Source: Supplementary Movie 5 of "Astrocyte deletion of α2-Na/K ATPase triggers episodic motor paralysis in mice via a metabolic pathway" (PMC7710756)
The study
The authors delete the ion pump α2-Na/K ATPase from astrocytes in mice (mGFAP-Cre; floxed Atp1a2) and examine behaviour, cortical activity and brain metabolism. Loss-of-function mutations of this pump cause familial hemiplegic migraine.

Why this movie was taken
Unanaesthetised, head-fixed mice were imaged repeatedly (90 min sessions between P27 and P62) through a clear window on the intact skull over the dorsal cortex, with no stimulus applied. This is one recording from a conditional knockout; "sCSD1" is the authors' event label. Left panel: change in total haemoglobin (Tot. Hgb, in µM), calculated from reflected LED light; red is increase, blue decrease, white no change. It reports blood, not neuronal activity directly. Right panel: voltage from one EEG screw on the right hemisphere, drawn progressively. Playback is 10x real time. The EEG axis is labelled ms (0 to 6 × 10^6), but at the stated 10,000 Hz sampling it may count samples (about 600 s), so absolute time is uncertain. No spatial scale bar.

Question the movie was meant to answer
How, if at all, do total haemoglobin across the dorsal cortex and the right-hemisphere EEG change over time without stimulation, and where?

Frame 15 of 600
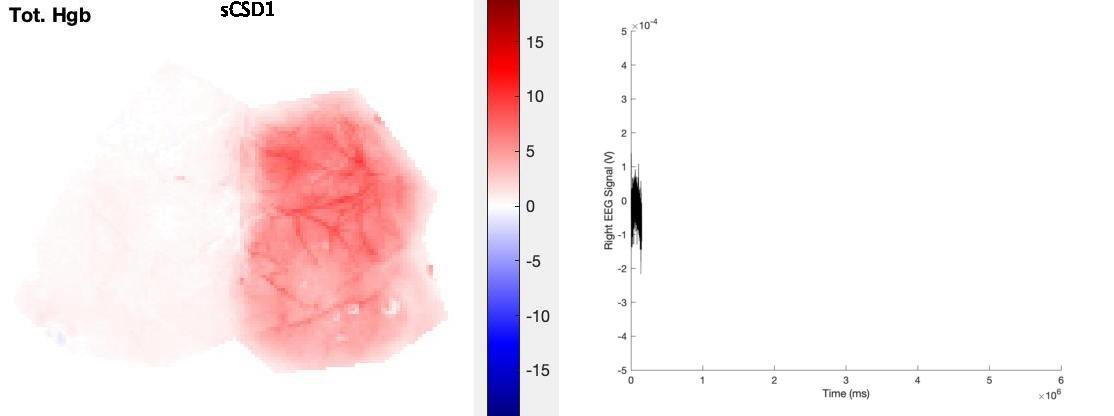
The dorsal cortex of an awake mouse is seen through its skull as two hemispheres meeting at the midline, each fed by branching surface vessels. Active neurons release K⁺ and glutamate. Astrocytes normally help clear both, with α2-Na/K ATPase pumping K⁺ inward and maintaining the Na⁺ gradient that drives glutamate uptake; mice with half the pump clear both more slowly (PMC4967947). Here both could linger and push neighbouring tissue toward mass depolarisation, the event named in the label. Total haemoglobin reports it only indirectly, through vessels dilating or constricting.

A dilation is already under way in one hemisphere, probably the right if the map is conventionally oriented. Its central cortex starts about 9 µM above reference, in places 10–11 µM, and falls to about 6 µM by frame 15, while strips beside the midline and at the frontal edge still gain 1–3 µM and peak between frames 5 and 15. The crest of excess is therefore just arriving there. A fixed offset could not make a moving crest, and the near-flat left hemisphere argues against a body-wide pressure change. In companion knockout recordings with a neuronal calcium reporter, a calcium wave crosses with or just ahead of such a rise, so the depolarisation front has probably already crossed most of this hemisphere. Zero is each point's average over the recording, so the true resting level is unknown. The right EEG slides from about zero to −0.06 mV with brief larger negative deflections, but still fluctuates, so cortical activity is not silenced.

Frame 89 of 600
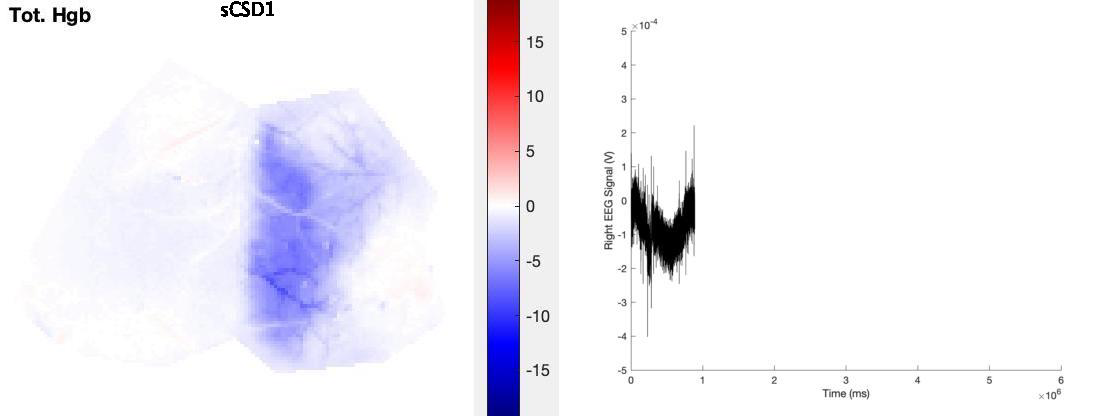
The right hemisphere swings from excess blood volume to deficit, probably as vessels constrict in the wake of a spreading depolarisation. The excess fades almost hemisphere-wide, and the branching surface vessels drop out of it before the tissue between them, as expected if larger vessels narrow first. From about frame 45 a deficit appears beside the midline, mainly posteriorly if the map is conventionally oriented, and extends anteriorly and laterally, reaching about 5–8 µM below reference and covering some 60% of the hemisphere. The far posterolateral cortex only loses its small excess and reaches zero.

This ordered spread, with the left hemisphere little changed, argues against a general circulatory change, but the deficit need not be the depolarisation front itself. It starts beside the midline, where the earlier excess arrived late, and in companion recordings a comparable deficit begins roughly 40–80 s after the neuronal calcium wave has entered a region. Hyperaemia followed by low flow is a known sequence after spreading depression (PMC10454766), and high K⁺ can constrict brain vessels (PMC7416967).

The right EEG falls to about −0.14 mV by frame 24 with sharp negative deflections, jumps up near frame 28, then sinks slowly to −0.14 mV again near frame 55, and returns almost to zero while blood volume keeps falling. This fits transient depolarisation near the screw, but its fast fluctuations keep about the same width, so suppression is not evident, and one screw cannot exclude drift or movement.

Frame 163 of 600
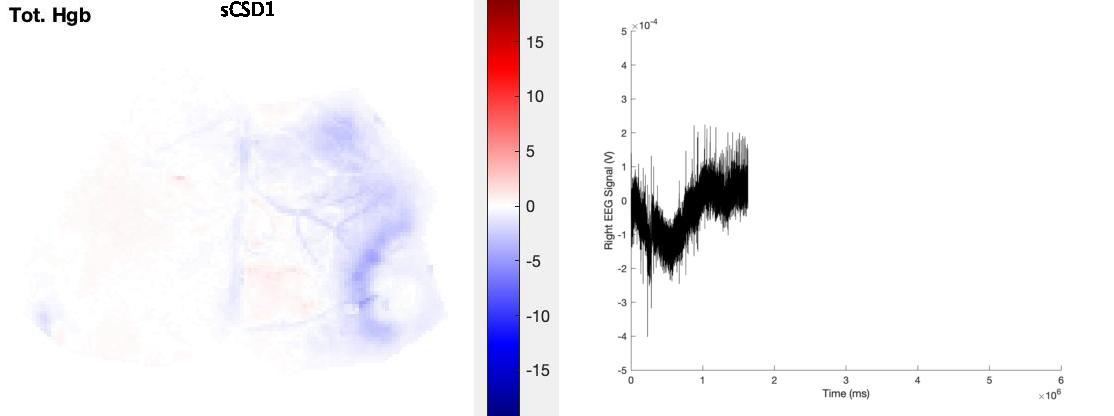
The right hemisphere regains blood volume in roughly the order it lost it, as expected if each region's vessels constrict for a while and then relax in turn. Cortex beside the midline returns to near zero first, its posterior part slightly above reference, while the deficit shifts anterolaterally, reaching about 8 µM there near frame 121 before fading. What remains is a weak anterolateral patch and a curved band closing around the posterolateral pocket, whose vessels lose blood late. Constriction is the likeliest cause, since blood volume alone cannot show vessel diameter. The larger vessels and midline stay slightly low after nearby tissue recovers, perhaps because venous volume refills more slowly. The left hemisphere flickers by no more than about 0.5 µM, so no wave crosses visibly.

The right EEG climbs to a plateau near +0.04 mV by about frame 103, before the lateral deficit is deepest, dips slightly, then shows frequent brief positive spikes. Probably neurons near the screw have repolarised as their ion gradients are restored, although other pumps must contribute without astrocytic α2. Blood loss that goes on spreading after this recovery looks more like a delayed vascular response than ongoing depolarisation, though the screw does not sample lateral cortex. The spikes could be renewed activity or movement.

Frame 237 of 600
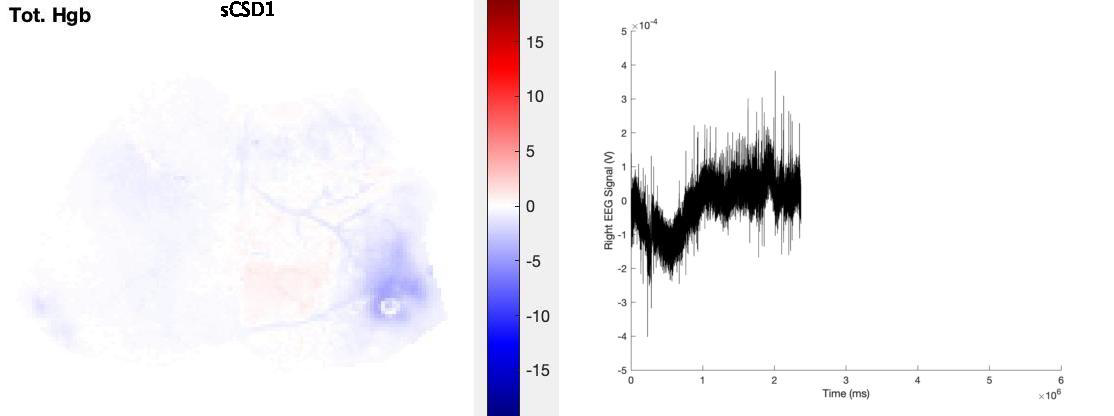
The posterolateral cortex is the last region to lose blood volume. The curved deficit contracts inward from its outer edge and fills most of the once near-zero pocket, reaching about 4–5 µM below reference before easing. The vessels there therefore respond late, some 150 s after those beside the midline. This does not show that depolarisation arrived late: in one companion knockout recording the neuronal calcium wave enters posterolateral cortex first, yet blood volume there still falls after medial cortex. Local vascular supply or a weaker constrictor response could delay the loss. The tiny pale core is a fixed ring already present during the initial excess, so it is most likely an optical feature, not spared tissue. Meanwhile the anterolateral deficit nearly clears, while posteromedial cortex stays about 0.5–1 µM high, perhaps from mild dilation.

Blood volume along the posterior midline briefly rises by up to 1–1.5 µM near frames 194–198 and spreads weakly into both hemispheres. The right EEG humps to about +0.1 mV at nearly the same time, then drops to near zero and settles around +0.03 mV with large spikes in both directions. A shared, front-free rise together with this hump suggests arousal or movement rather than a second wave. The earlier deep trough does not recur, so cortex near the screw has probably stayed repolarised.

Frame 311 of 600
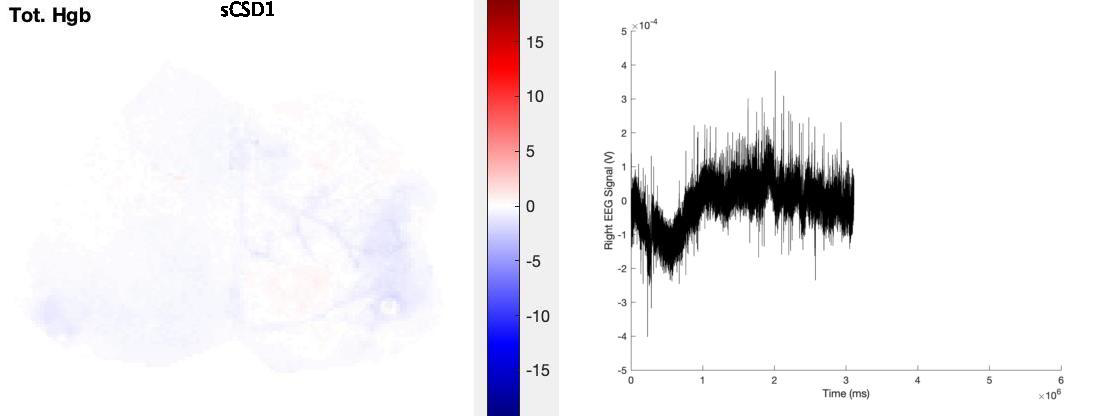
The posterolateral cortex, last to lose blood volume, now refills gradually. Its deficit shrinks from about 4 µM to just over 1 µM without moving on or reappearing elsewhere, so vessels there are probably relaxing from a constriction that has reached its last region. The pale core keeps its position throughout, as an optical feature would.

Both hemispheres gain and lose small amounts of blood together. The clearest gain, near frame 265, is about 0.5–1 µM along the midline and into both sides, and a dip of similar size follows near frame 282. With no advancing front, these look more like ordinary changes in vascular tone during arousal or movement than a second depolarisation. The posteromedial excess fades from about 0.5–0.8 µM to near zero, so it was a transient.

The right EEG dips briefly at the start of the interval, well before the shared gain, then eases toward zero with its fluctuations preserved and fewer large positive spikes. Cortex near the screw therefore remains active; the slow decline could be continued ionic recovery or electrode drift.

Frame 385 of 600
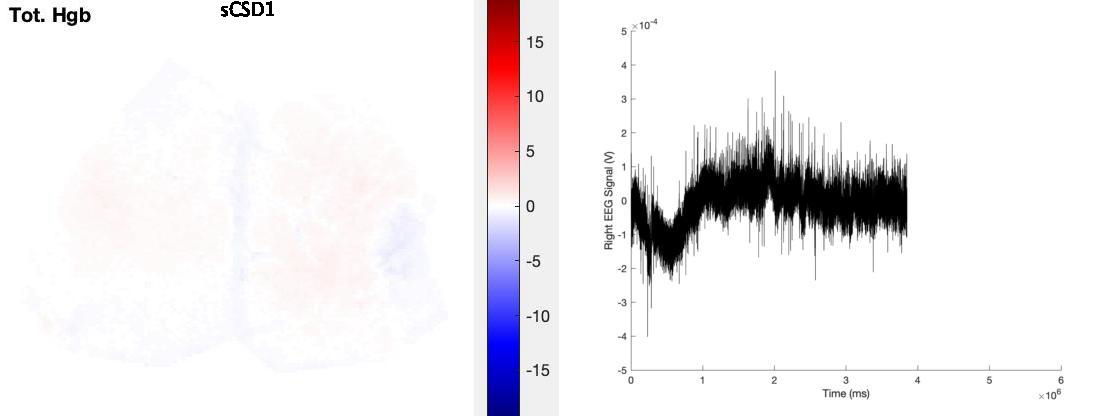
The right cortex has nearly regained its blood volume, and no second wave starts. The branching surface vessels return to near zero early on, and the lateral deficit shrinks to a patch less than 1 µM low, clearing at its posterior end first. That patch neither advances nor deepens, so it is probably slow vascular recovery rather than ongoing depolarisation. The tiny core fades from view as its surroundings reach zero, as an optical feature would when there is no signal around it to interrupt.

Both hemispheres drift weakly above and below reference, often together, and end within about 0.5 µM of it. This resembles spontaneous arteriolar tone changes in an awake mouse, although movement could contribute. The right medial cortex stays slightly high more consistently than the left, by only a few tenths of a µM. The midline remains slightly low, perhaps in its large venous sinus.

The right EEG stops declining and settles near zero with preserved fluctuations, apart from one isolated negative spike. This favours ionic recovery near the screw over steady electrode drift, without proving it.

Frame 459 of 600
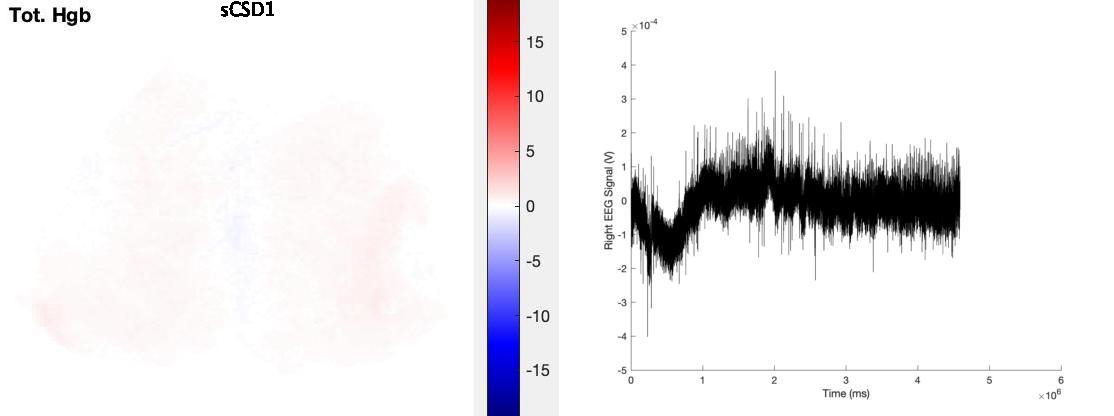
The right cortex completes its vascular recovery and no second wave starts. The last lateral deficit fades, briefly showing again when blood volume dips in the left hemisphere and along the midline near frame 398, then reaches near zero. Fading remnant and ordinary fluctuation probably just add together, which argues against renewed constriction. Cortex just medial to this patch ends about 0.6–0.8 µM above reference. This need not be dilatory overshoot: zero is the recording's average, and in cortex that spent a long time in deficit the average may lie below its resting level. A similar excess at the left posterolateral edge also shows that it need not be a consequence of the wave.

Both hemispheres rise and fall by about 0.5 µM without an advancing front, as expected from spontaneous arteriolar tone or arousal. The right usually stays slightly higher, but the two nearly match by the end.

The right EEG holds its baseline near zero, so cortex near the screw shows no new sustained depolarisation. Its fluctuations gradually widen, with more frequent brief positive peaks to about 0.15 mV. Neuronal activity may be strengthening as ion gradients settle, but muscle activity or movement could look the same.

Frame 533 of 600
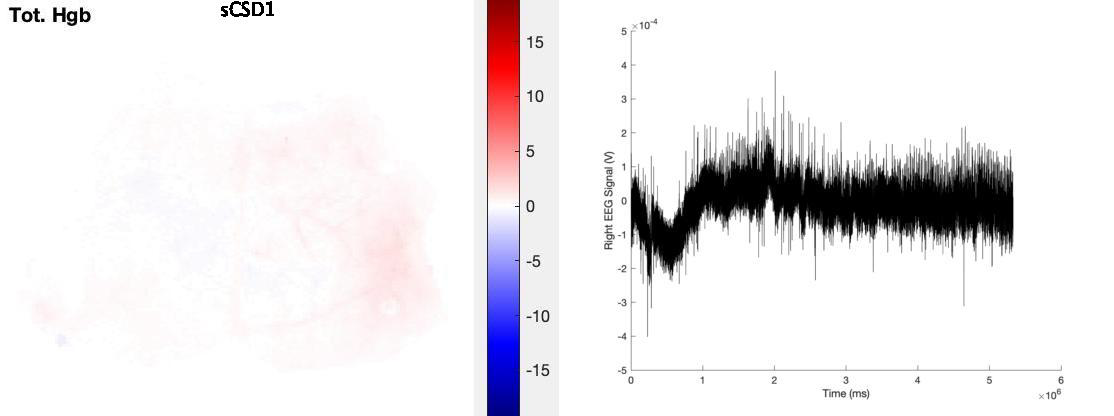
The right posterolateral cortex, last to lose blood volume, now holds the clearest excess, about 1–1.5 µM. It builds in place without a travelling front, and nearby right surface vessels also become slightly positive, so blood volume there really is still rising relative to the rest of the cortex, as if arteriolar tone has fallen locally. Whether this exceeds the resting level is uncertain, because zero here is an average that includes the region's own long deficit; late refilling, mild overshoot and spontaneous dilation all remain possible. In other studies, spreading depolarisation can be followed by low flow for up to an hour (PMC10454766); blood volume shows no large lasting deficit here, though volume is not flow. The pale core reappears in its old position now that its surroundings are high, as a fixed optical feature should.

Both the left hemisphere and right posteromedial cortex dip by about 0.6 µM near frame 500, then recover, consistent with shared fluctuations in vascular tone. Right posteromedial cortex has lost its earlier excess.

The right EEG fluctuates more widely around a baseline near zero, with one sharp negative spike to about −0.3 mV but no slow trough. Cortex near the screw therefore shows no second sustained depolarisation; the spike could be movement.

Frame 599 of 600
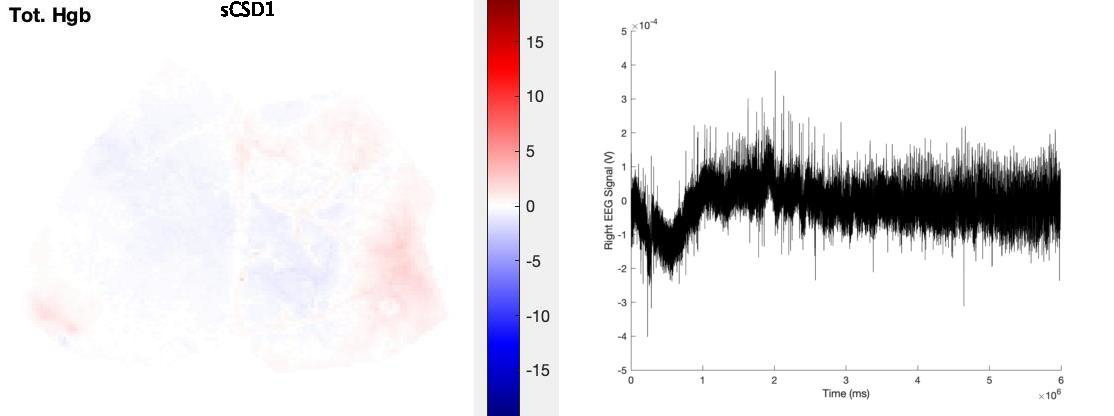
The cortex ends the recording without a second wave, and its vessels show only small, mostly shared changes in tone. The left hemisphere and medial right cortex repeatedly gain and lose about 0.5 µM of blood with no advancing front, as in ordinary arousal-linked vascular fluctuation. Right posteromedial cortex, where the deficit first appeared, stays lower than its surroundings throughout and dips most, to about −0.5 µM on average and −1 µM in places, between surface vessels that remain near or slightly above zero. Its small vessels may be slightly constricted, so a weak late post-wave deficit is possible. The posterolateral excess grows to about 2 µM through these swings. It may be slow refilling, since zero averages in that region's long deficit, or mild overshoot, and a similar patch at the left posterolateral edge keeps an edge effect possible.

The right EEG stays centred near zero, widening at the end with spikes to about ±0.2 mV and no slow trough. Cortex near the screw probably remains repolarised and active, although movement could add spikes. The movie thus supports the aftermath of one unprovoked, right-sided event with largely recovered blood volume, but cannot by itself show that losing α2 caused it.

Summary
Astrocytes normally help clear K⁺ and glutamate released by neurons, with α2-Na/K ATPase supporting both tasks. Without it, cortex may depolarise en masse more easily. Here the right hemisphere probably underwent one spreading depolarisation, seen mainly through its vessels. One frame is about one second, so the recording lasts about 600 s.

At frame 1 central right cortex already held about 9 µM excess blood volume and was falling, while the excess was still arriving beside the midline and at the frontal edge (frames 5–15). From frame 45 a deficit, probably constriction, spread from beside the midline, reaching 5–8 µM medially by frame 89 and about 8 µM anterolaterally near frame 121. The right EEG fell to about −0.14 mV near frames 24 and 55, and recovered to about +0.04 mV by frame 103. Posterolateral cortex lost blood last, by 4–5 µM around frames 200–240, and was refilling at frame 311. Blood volume was near zero by frame 459. Until frame 599 only shared fluctuations of about 0.5 µM and weak regional differences followed, with the EEG active around zero.

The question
The movie answers the question partly. Without stimulation, right-hemisphere haemoglobin was first high, with its crest moving to the midline and frontal edge (frames 1–15). A deficit then travelled from beside the midline to lateral (frames 45–163) and finally posterolateral cortex (frames 163–237), before recovering (frames 237–459). The left hemisphere showed no travelling deficit. The right EEG made a slow negative excursion early in this sequence, then recovered and stayed active while blood loss was still spreading laterally.

The order of blood loss is clear, but it is probably the delayed vascular aftermath rather than the depolarisation front, which in companion recordings with a neuronal calcium reporter travels with the earlier rise. The onset and origin are missed. Haemoglobin is indirect, one screw cannot map voltage or exclude drift, and zero is each point's average over the recording, so true resting levels are unknown. The role of α2 loss remains unresolved.

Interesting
Excess and deficit do not follow the same path. The excess reaches the midline and frontal edge late, yet the deficit starts beside the midline and moves laterally. Dilation probably accompanies the depolarisation, and constriction follows on a timetable set by local vessels. Confidence is moderate, because this movie starts after onset. Imaging extracellular K⁺ with arteriole diameter from before onset would test it.

The deficit curves around posterolateral cortex and closes inward (frames 163–237). I am confident of the late blood loss, but it need not mean late or resisted depolarisation: in one companion recording the calcium wave enters this region first and its blood loss still lags medial cortex. Mapping repeated events with calcium and vessel imaging would test whether vascular supply sets the delay.

At frame 599, right posteromedial cortex is 0.5–1 µM low while posterolateral cortex is up to 2 µM high. Vessel tone may recover differently by region, but the averaging reference and a similar left-edge excess could explain part of this. Confidence is low. Longer recordings with a pre-event baseline, laser speckle flow imaging and event-free sessions would test this.

